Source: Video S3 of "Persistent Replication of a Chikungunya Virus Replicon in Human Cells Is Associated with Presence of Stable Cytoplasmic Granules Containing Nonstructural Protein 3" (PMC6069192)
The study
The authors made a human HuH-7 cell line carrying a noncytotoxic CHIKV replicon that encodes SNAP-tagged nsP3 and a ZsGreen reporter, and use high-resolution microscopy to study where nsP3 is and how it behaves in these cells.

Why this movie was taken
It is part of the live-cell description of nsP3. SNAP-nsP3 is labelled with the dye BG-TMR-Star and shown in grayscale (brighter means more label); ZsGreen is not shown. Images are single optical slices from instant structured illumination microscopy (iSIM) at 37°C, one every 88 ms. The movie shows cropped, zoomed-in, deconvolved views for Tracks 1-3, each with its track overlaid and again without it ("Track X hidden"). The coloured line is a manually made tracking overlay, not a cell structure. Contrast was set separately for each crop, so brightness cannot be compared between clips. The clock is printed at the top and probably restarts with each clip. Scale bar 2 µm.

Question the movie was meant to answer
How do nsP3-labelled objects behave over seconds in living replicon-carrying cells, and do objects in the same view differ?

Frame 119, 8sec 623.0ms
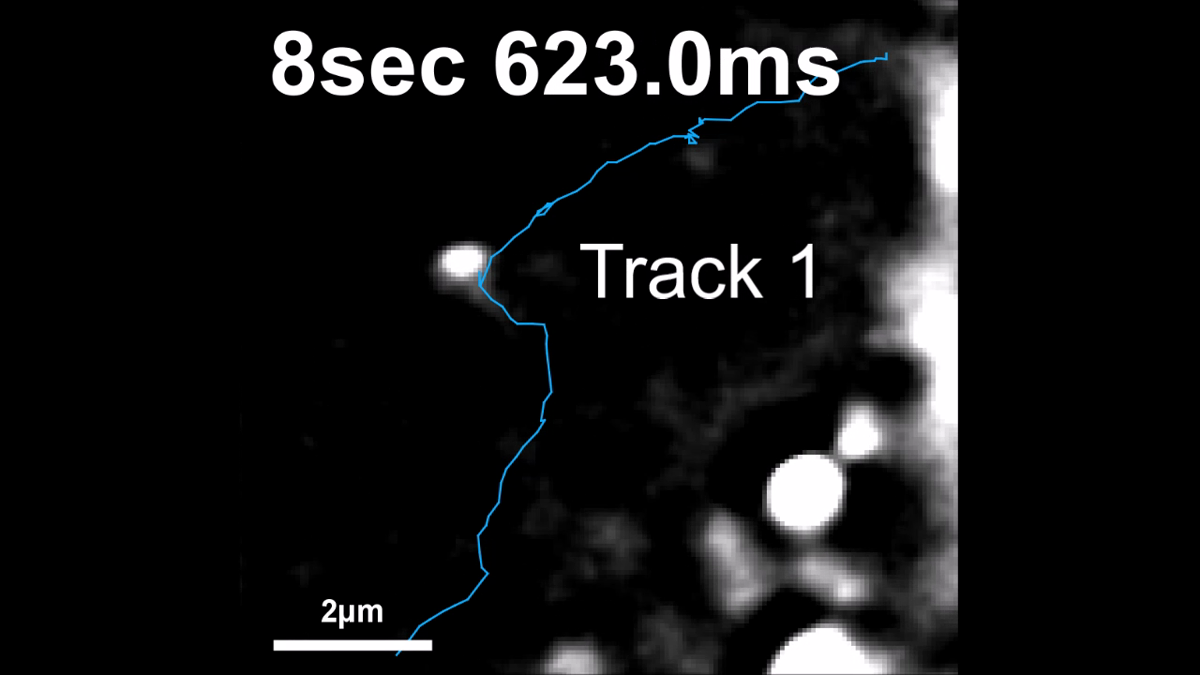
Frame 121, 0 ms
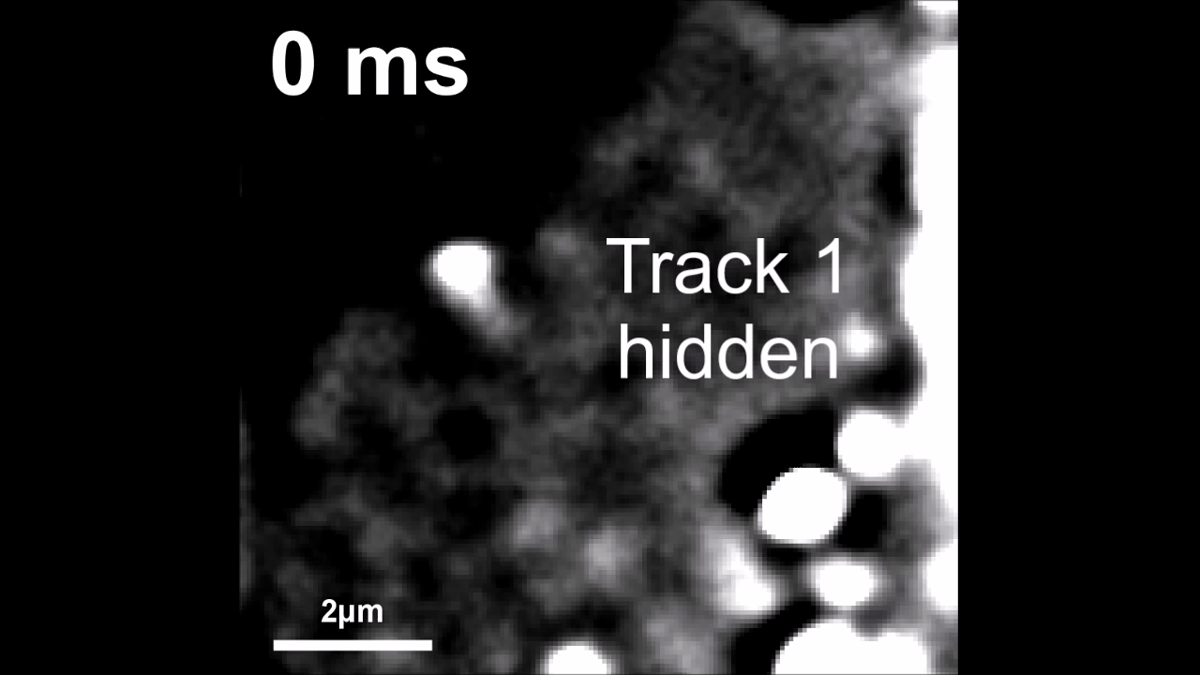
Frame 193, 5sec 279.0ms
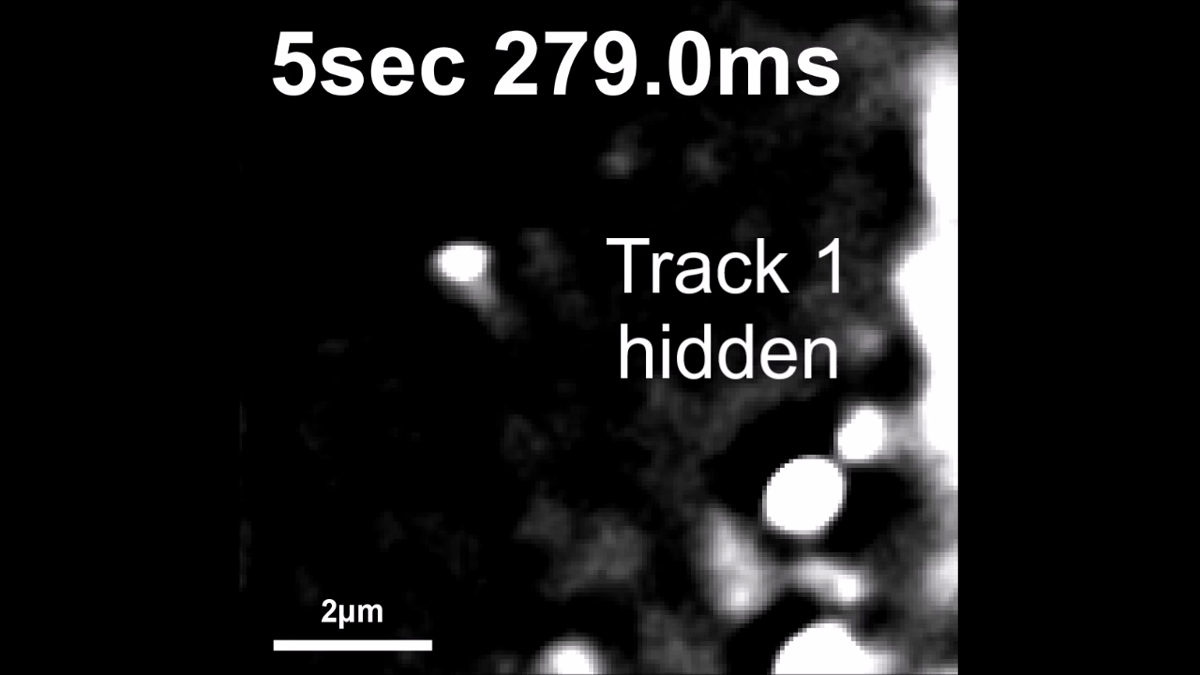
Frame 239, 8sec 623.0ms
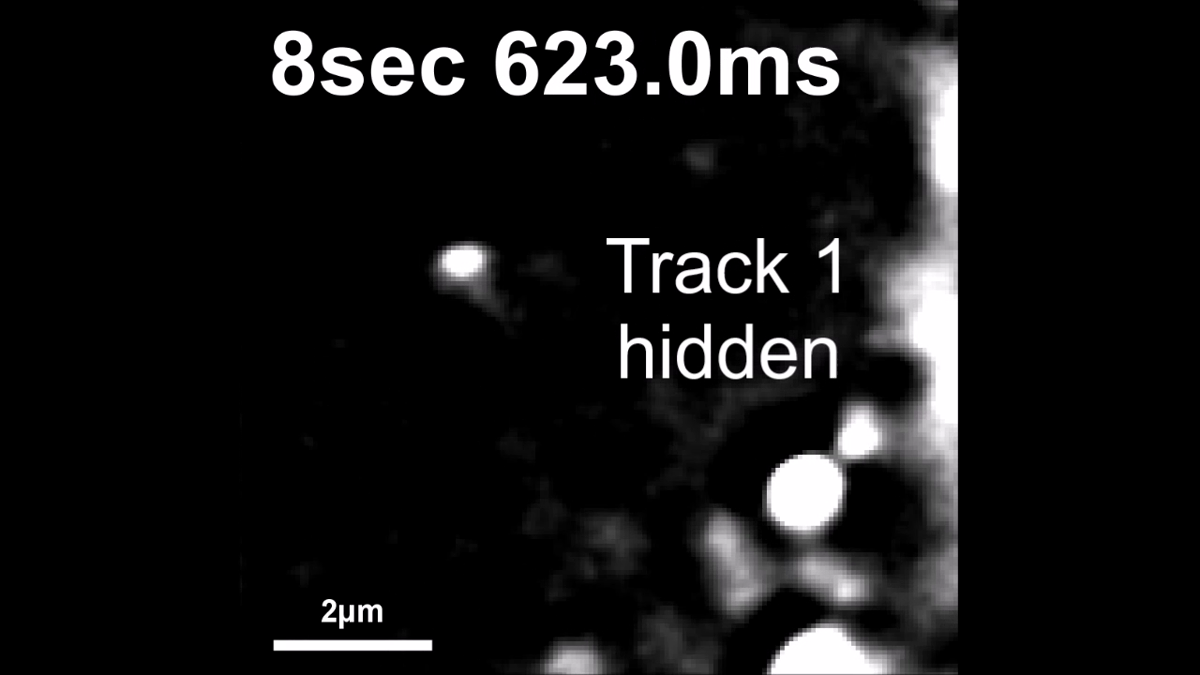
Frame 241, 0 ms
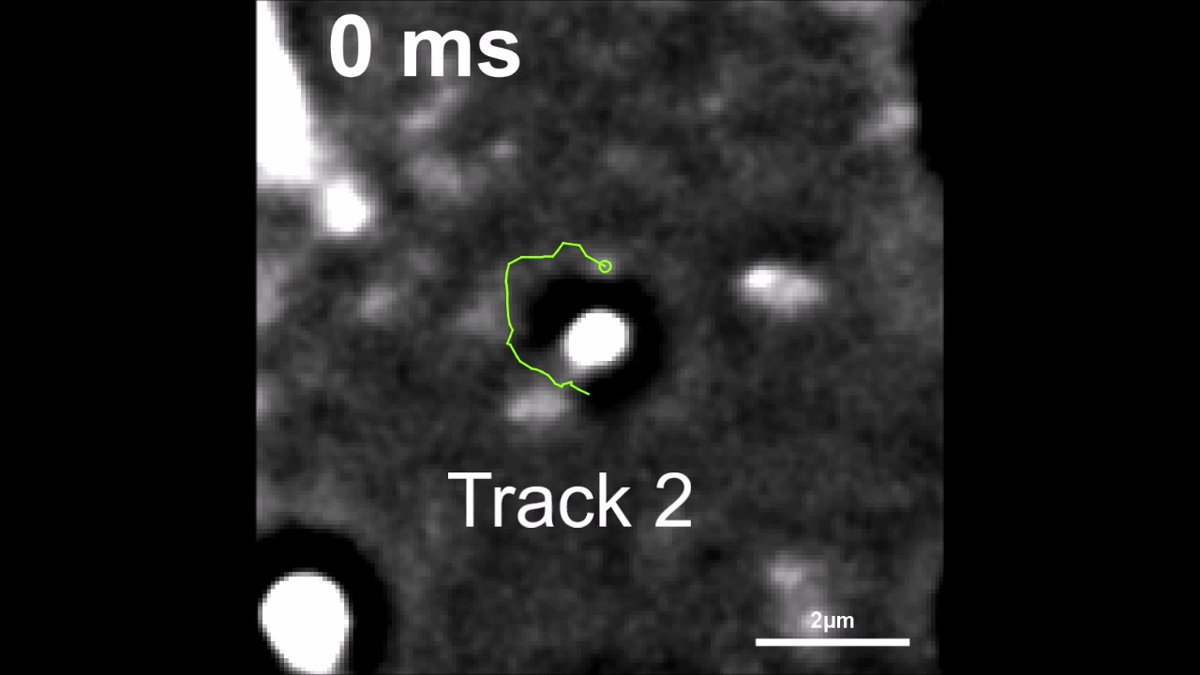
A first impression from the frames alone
Two nsP3 assemblies run in opposite directions on one route and both re-emerge after overlapping. Seen: with the line hidden, a fainter assembly leaves the side of the mass at about 3.5 s and runs at about 2 µm/s toward the Track 1 traveller. They overlap at about 5.0 s and two spots reappear. Established: microtubules carry opposing motors, and their speeds reach this range. Inference: small nsP3 assemblies use a shared bidirectional track (one microtubule or a bundle) and do not coalesce on contact, so small assemblies may be membrane-bound or gel-like, not freely fusing droplets. Swapped identities are not excluded.

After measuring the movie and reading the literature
Two viral-protein spots meet, then separate again
In one event in one human cell carrying a chikungunya replicon, two small spots of the viral protein nsP3 approach along much the same path, become one spot in a single frame, and two spots come apart within about a quarter of a second; they more likely passed each other than bounced, but this is not proven.

Untested first: the movies carry no microtubule label, inhibitor, volume imaging or identity label, so track, motors and depth are inference.

nsP3, a chikungunya replication protein, sits in large still granules and small fast objects. The first reader saw two small objects run towards each other, overlap and separate. This is in the pixels: one event, one cell.

With the line hidden, a kymograph along Track 1 shows an X. Track 1 has passed the isolated granule and paused. A second spot, first followed about 1 µm from the bright mass, approaches at 1.9 µm/s on average, 2.8 at most from 3.5 s on. The two are 0.46 µm apart at 4.84 s, one spot at 4.93 s, and 0.81 µm apart at 5.10 s. The left-going spot is faint but none of 1,454 nearby control discs is as bright. It ends at a patch that was already there. The incoming half of the route matches Track 1's later path within 0.1 µm, but the left-going spot leaves Track 1's earlier path by up to 0.4 µm, so 'one route' holds for half the passage.

Crossing is the best reading, about 62%. The incoming spot keeps its speed if it became the left-going one. Against this, Track 1 was slow just before the meeting, a two-spot fit of the merged frame needs shorter steps without crossing, and brightness afterwards (43/17, 57/16) does not match the near-equal pair before (48/49). Rebound (20%) and merger or transfer (13%) remain open.

The material-state claim goes too far. Overlap lasted at most about 0.26 s at unknown depth. Other data bear on it better: one S4 pair, Tracks 5 and 6, overlaps and is resolved again, though it may be tethered; the authors' FRAP shows no exchange in granules, and TIRF shows nsP3 moving with membrane. No second opposed crossing was found in S4 or S5; S6 could not be judged.

The paper plots Track 1 and its speed, without the partner in what I read. Oppositely moving organelles passing each other are described in axons, and Sindbis imaging describes vesicles fusing with replication vacuoles. What remains new is a single example with an alphavirus protein. Two-colour pulse labelling, volume imaging with labelled microtubules and the raw full-rate recording would decide it.

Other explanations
1. Rebound or exchange of roles (about 20%). For: shorter steps in the two-spot fit, Track 1 slow and jittering beforehand, and brightness does not exclude it. Against: the incoming spot would reverse from about 2.7 µm/s within one or two frames.
2. Merger or partial transfer (about 13%). For: right-going rises to 57-74, left-going falls to 12-17 from 33-49. Against: Track 1 alone varied 41-76 before the meeting, and the patch reached by the left-going spot brightens.
3. Left-going spot is patch flicker or a deconvolution artefact (about 5%). Against: 0 of 1,454 control discs as bright; continuous kymograph trace. For: only two frames clearly resolve it, and no raw copy exists in the movies opened.
4. Passing at different depths without contact: not excluded by one optical slice. It is a form of crossing (inside the 62%) but would remove the shared-track and no-coalescence inferences.

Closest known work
Nearest opened: PMC9718525. In axons, NPY-tagged organelles 'overtook each other, passed by in different directions', and NPY and RAB7 organelles cross, at mean speeds 1.1-2.4 µm/s. Same kind of event; different cargo and cell. What is left as new: one example with a viral nsP3 object in a hepatoma cell.
PMC6069192 (opened): same data; reports Track 1, membrane cotrafficking and non-exchanging granules, not the meeting in what I read.
PMC5312085 (opened): live Sindbis nsP3/E2 imaging; glycoprotein vesicles travel to and fuse with larger replication vacuoles. Same genus; passages read describe fusion, not nsP3 objects passing head-on.
PMC5515888 (opened): SNAP-nsP3 clusters imaged hourly; no fast motion in the passages read.
Spuul et al. 2010 (Semliki Forest virus): not found in the open search, not opened, known only from these papers' references and description; it could already show such events.
PMC4976208, PMC4148197: listed by search, not opened.

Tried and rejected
Repeated frames: none among those decoded. Overlay clip to fill time gaps: same time points, correlation 0.993-0.996. Raw view: Video S2 shows a different field, so deconvolution could not be tested directly. Aperture photometry of the left patch: too noisy because of the granule's halo and clipping. First control-disc test: contaminated by bright cytoplasm, 99th percentile 30.7, above the spot's 25.6; replaced by a local test. Other opposed crossings: none in S4 or S5 maps; TIRF map too crowded. Automatic separation in S4 frames 393-401 picked a wrong second peak; pictures used instead. My first draft said both objects kept their speed through the meeting; a check shows this for the incoming one only, so crossing was lowered from 75% to 62%.

